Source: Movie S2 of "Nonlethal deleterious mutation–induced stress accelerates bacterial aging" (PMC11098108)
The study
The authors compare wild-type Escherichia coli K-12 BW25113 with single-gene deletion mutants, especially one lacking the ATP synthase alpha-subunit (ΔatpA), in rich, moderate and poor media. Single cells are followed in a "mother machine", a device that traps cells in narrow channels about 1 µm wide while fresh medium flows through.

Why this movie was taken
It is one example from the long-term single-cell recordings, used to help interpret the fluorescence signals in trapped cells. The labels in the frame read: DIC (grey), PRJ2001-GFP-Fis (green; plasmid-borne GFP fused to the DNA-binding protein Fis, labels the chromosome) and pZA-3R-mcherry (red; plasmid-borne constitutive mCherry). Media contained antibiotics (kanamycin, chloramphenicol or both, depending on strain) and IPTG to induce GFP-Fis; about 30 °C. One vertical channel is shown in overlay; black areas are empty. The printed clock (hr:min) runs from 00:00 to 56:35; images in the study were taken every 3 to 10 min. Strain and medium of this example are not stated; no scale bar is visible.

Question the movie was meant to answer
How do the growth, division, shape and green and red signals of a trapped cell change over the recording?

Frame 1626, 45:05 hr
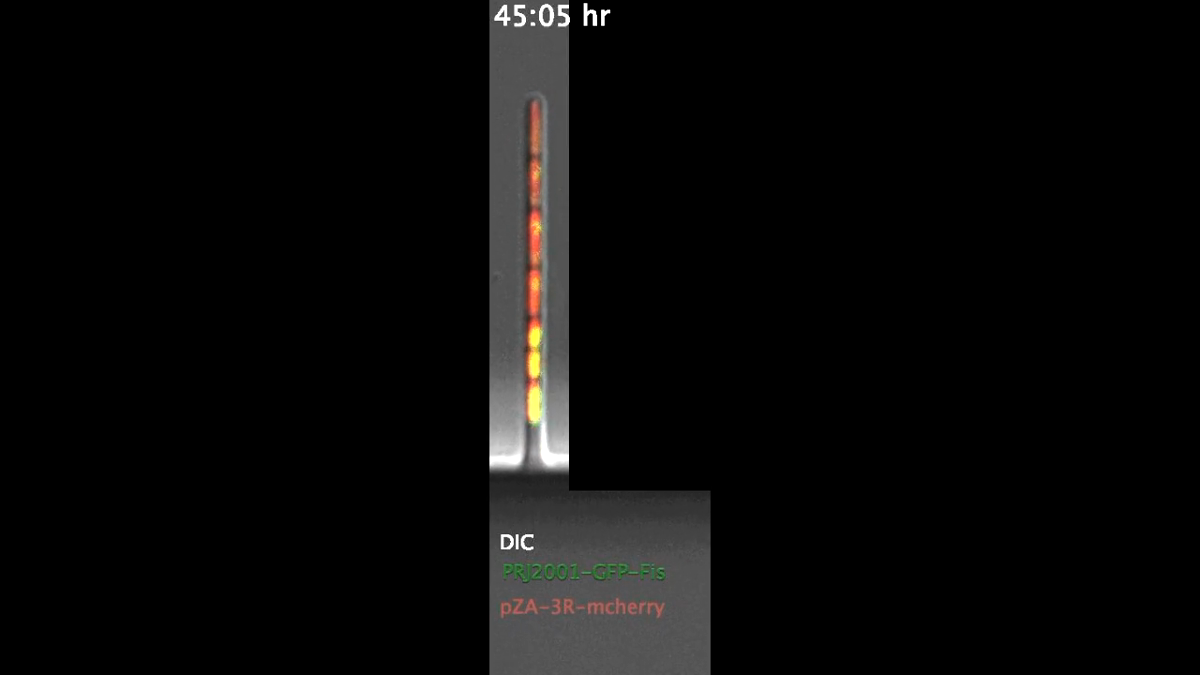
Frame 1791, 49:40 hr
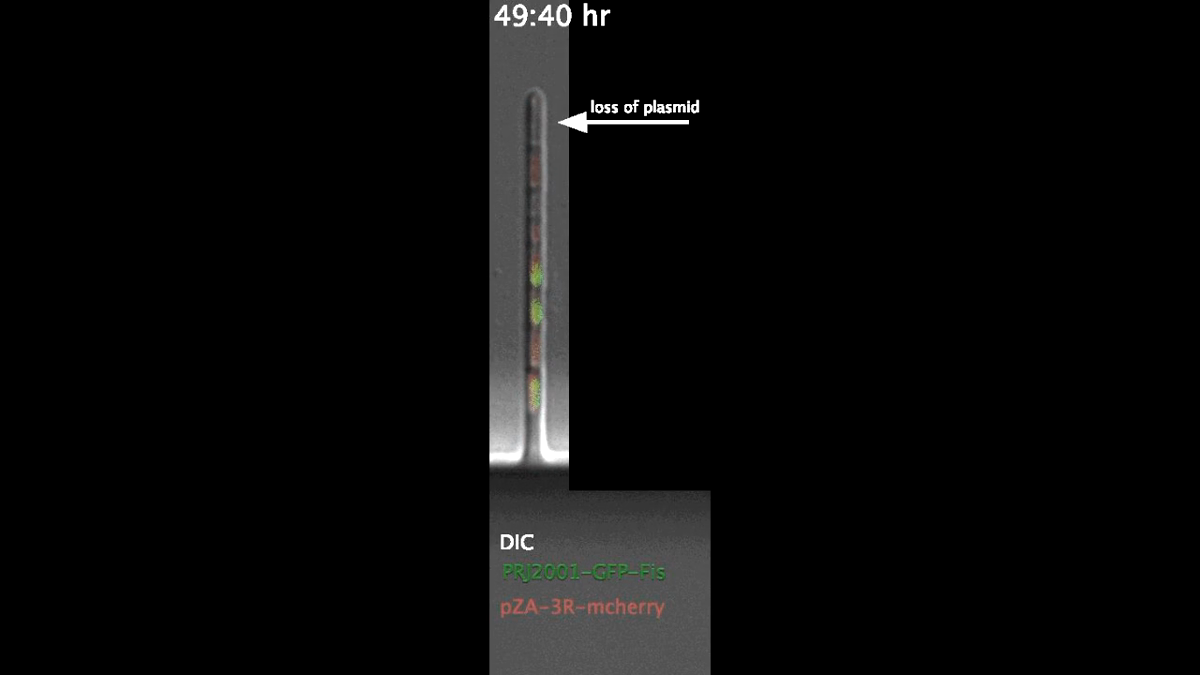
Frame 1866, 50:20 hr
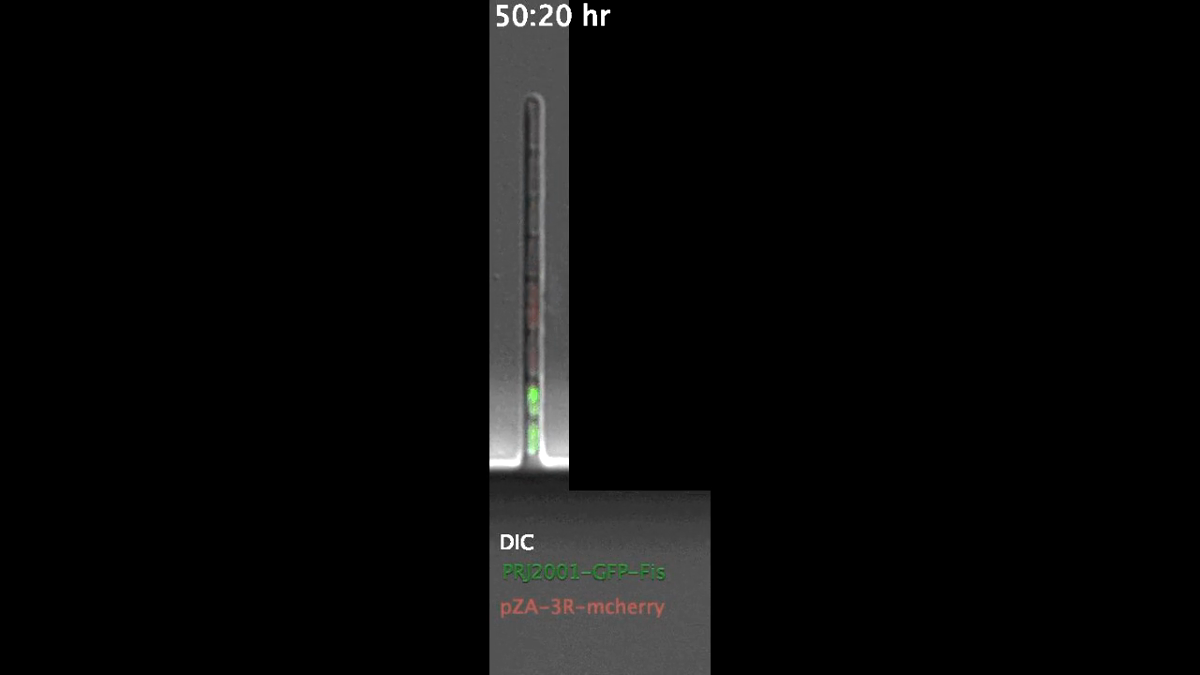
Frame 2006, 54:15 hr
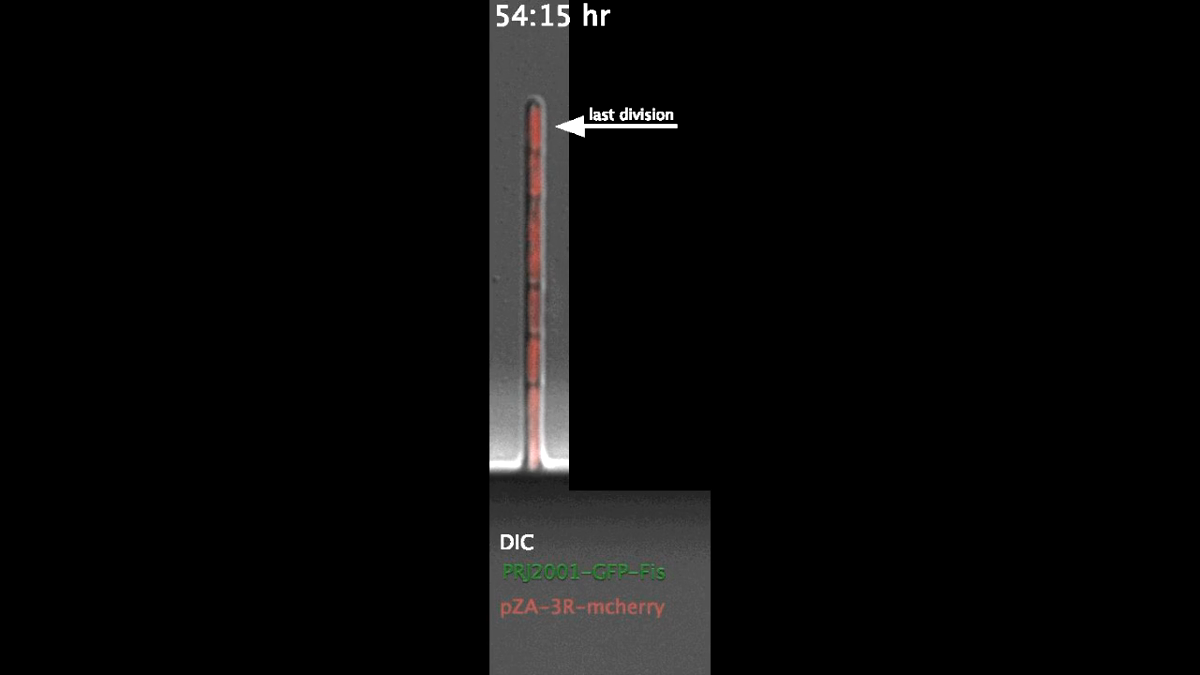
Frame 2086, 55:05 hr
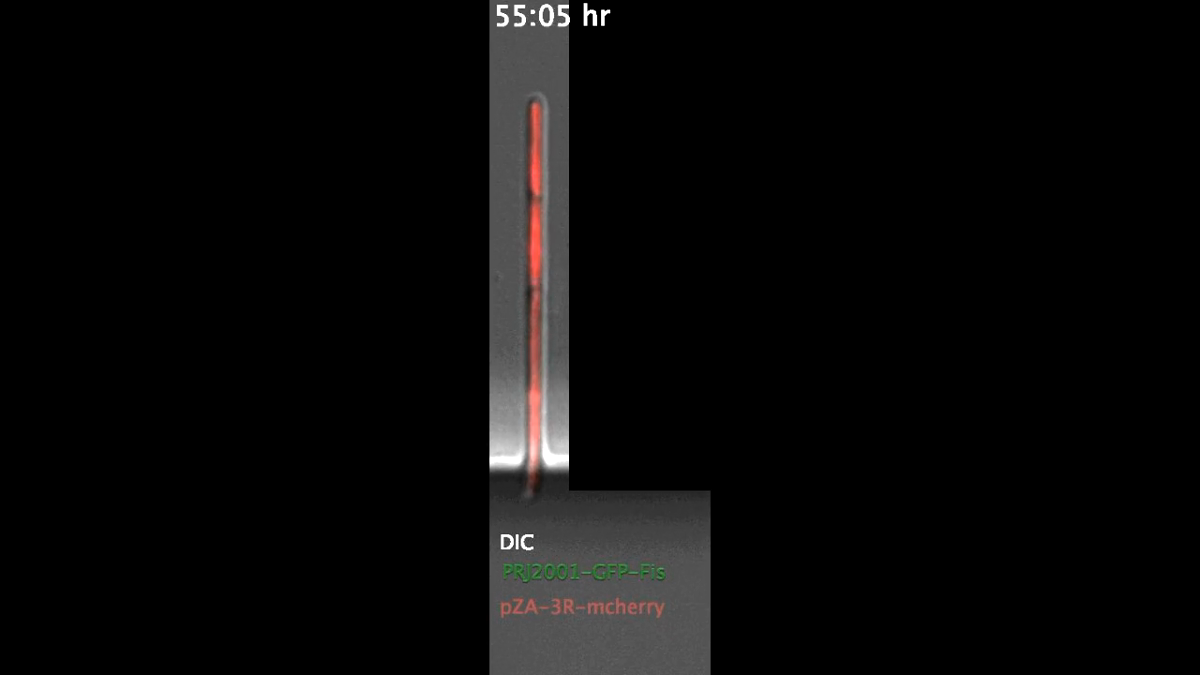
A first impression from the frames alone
MCherry returns after 'loss of plasmid', so the two reporters fail separately. Seen: inner cells have almost no reporter signal at 49:40-50:50. By 52:35 mCherry is strong and by 53:40 it fills the file despite several doublings, while GFP-Fis never returns. Established: a lineage truly lacking the mCherry gene could not resume synthesis. Inference: the mCherry plasmid persisted, and only the GFP-Fis plasmid was lost or silenced. Absent signal therefore does not prove plasmid loss. A file-wide mCherry drop at 49:25-49:35, too fast for dilution, also shows that detection changed near the label.

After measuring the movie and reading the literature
Red signal returns after green plasmid loss
In one trapped bacterial lineage, the green chromosome label vanished for good while the red label faded for about two hours and then came back, which fits the authors' own caption that only the plasmid carrying the green label was lost.

Untested first: nobody assayed the plasmids in this cell, and raw intensities are not available. What follows is one lineage in one movie.

The observation is real. In the innermost cell, green fades from about 48:45 to 49:15 and never returns. Red falls to the bottom of the display by 49:40, stays there to about 51:30, reappears at 51:35 and is strong by 52:35. The file grows throughout, doubling roughly every 54-60 minutes by a coarse measure, so the low lasts about two doublings.

A uniform brightness change cannot explain it. Within single frames, mother red is below a fifth of the brightest segment in 16 of 16 sampled frames during the low and 0 of 25 afterwards. A shifted display offset could still exaggerate this. Frame maxima argue against autoscaling, and growth did not slow measurably. The red is not propidium iodide, which was not used together with the mCherry plasmid.

The reader's detection warning is partly right. File-wide red drops 2.8-fold in one step at 49:35, and cells that stay bright green lose half their red, then partly regain it. Earlier drops over 2-fold occur in 11 of 444 steps, but ones this large in only 3. So an imaging change contributes, although the mother stays low long after that step.

The best explanation is permanent loss of the GFP-Fis plasmid with the mCherry plasmid kept. That is the reader's central inference, and it is also the authors' caption and supplementary table, which name only the GFP-Fis plasmid. The on-frame label is shorthand.

Why red dipped is untested. Mother red swings widely all through the movie, so another swing is the simplest account. Against this, the final low is deeper for longer than any earlier one after the start, and it coincides with loss of green. Coupling between the plasmids is therefore not excluded, but the red-green correlation over the movie is not significant.

The caution that a dim reporter does not prove plasmid loss is fair: green falls low and recovers several times here (some frames out of focus) and in two of three Movie S1 cells, also plotted in Fig. 6B,C. Wide plasmid variation and occasional total loss in single cells are known (PMC7935883, PMC10960800).

What is left as new is small: an undescribed temporary mCherry low, and a mismatch between the caption (loss at 54:15) and the movie (49:40). Figures 4-6 and S5-S8 do not show this cell's mCherry.

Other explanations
1. Exposure, focus or display change with constant mCherry: about 5% as sole cause; likely contributes to the 49:35 step and to jumps at 51:35 and 52:10. For: file-wide steps. Against: within-frame mother/brightest ratio below 0.2 in 16/16 then 0/25 frames. A changed display offset could exaggerate that ratio and cannot be excluded without raw data.
2. Per-frame autoscaling: about 3%. Against: red maximum ranges 28-194; green maximum falls to about 10 without amplified noise.
3. Slower growth concentrating mCherry before 52:35: about 3%. Against: no lengthening of doubling time (54-60 vs 54 min), within a coarse method. May add to the later rise during filamentation.
4. Both plasmids lost, red being dead-cell stain or autofluorescence: about 2%. Against: PI and the mCherry plasmid were not combined; red fills dividing cells.
5. GFP-Fis plasmid present but silent: about 8%. For: mother green was below 25 in 8 runs of 4+ sampled frames before the final loss and recovered each time (some of these frames are out of focus), and S1 GFP recovers in 2 of 3 cells. Against: more than 50 file frames of recovery time passed in no earlier low as completely dark, green stays absent to the end (about 6 h), and the cell filaments and lyses under antibiotic.
6. The two plasmids affect each other: see novel case; no significant mother red-green correlation (Spearman +0.18, p=0.20 overall; -0.31, p=0.17 after frame 1100).

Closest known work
Nearest: PMC11098108 (source; opened in passages, plus supplement): same cell, same conclusion of selective GFP-Fis plasmid loss. Left as new: only the undescribed transient mCherry low in one lineage, and the caption/label time mismatch.
PMC7935883 (opened, passages): single-cell plasmid counting in E. coli; cells without plasmid 1-5% by plasmid type, others 4-fold or more above the mean, and plasmid-free cells have low reporter. Differs: not a two-plasmid lineage over time.
PMC10960800 (opened, passages): copy number varies strongly between cells and over time, GFP tracks it; filamentation under ampicillin. Differs: one plasmid, drug pulse.
PMC10899753 (opened, passages): plasmid loss seen in single cells, followed by filamentation and death through a toxin-antitoxin system. Differs: mechanism.
PMC5369309 and PMC3061898 (not opened, abstracts only): long single-cell records with constitutive YFP; segregational loss of ColE1-like plasmids.

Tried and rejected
- Corrected from my first draft: I called the red low 'no larger than earlier swings'. Re-measured with the channel re-centred, it is the deepest sustained low, so 'ordinary swing' is lowered to about 60%.
- Corrected: 'common jitter'. Drops as large as the 49:35 step occur in only 3 of 444 earlier steps.
- Corrected: an outward branch 'recovers an hour before the mother'. It brightens (about 10 to 45, frames 1873-1909) but kept faint red and may never have been as dark.
- Autoscaling and slower growth rejected as the main cause.
- Red-green anticorrelation not significant.
- Movie S1 cannot test mCherry. 
- First array attempt failed on memory; early frames were off-centre in checks, fixed in a check.

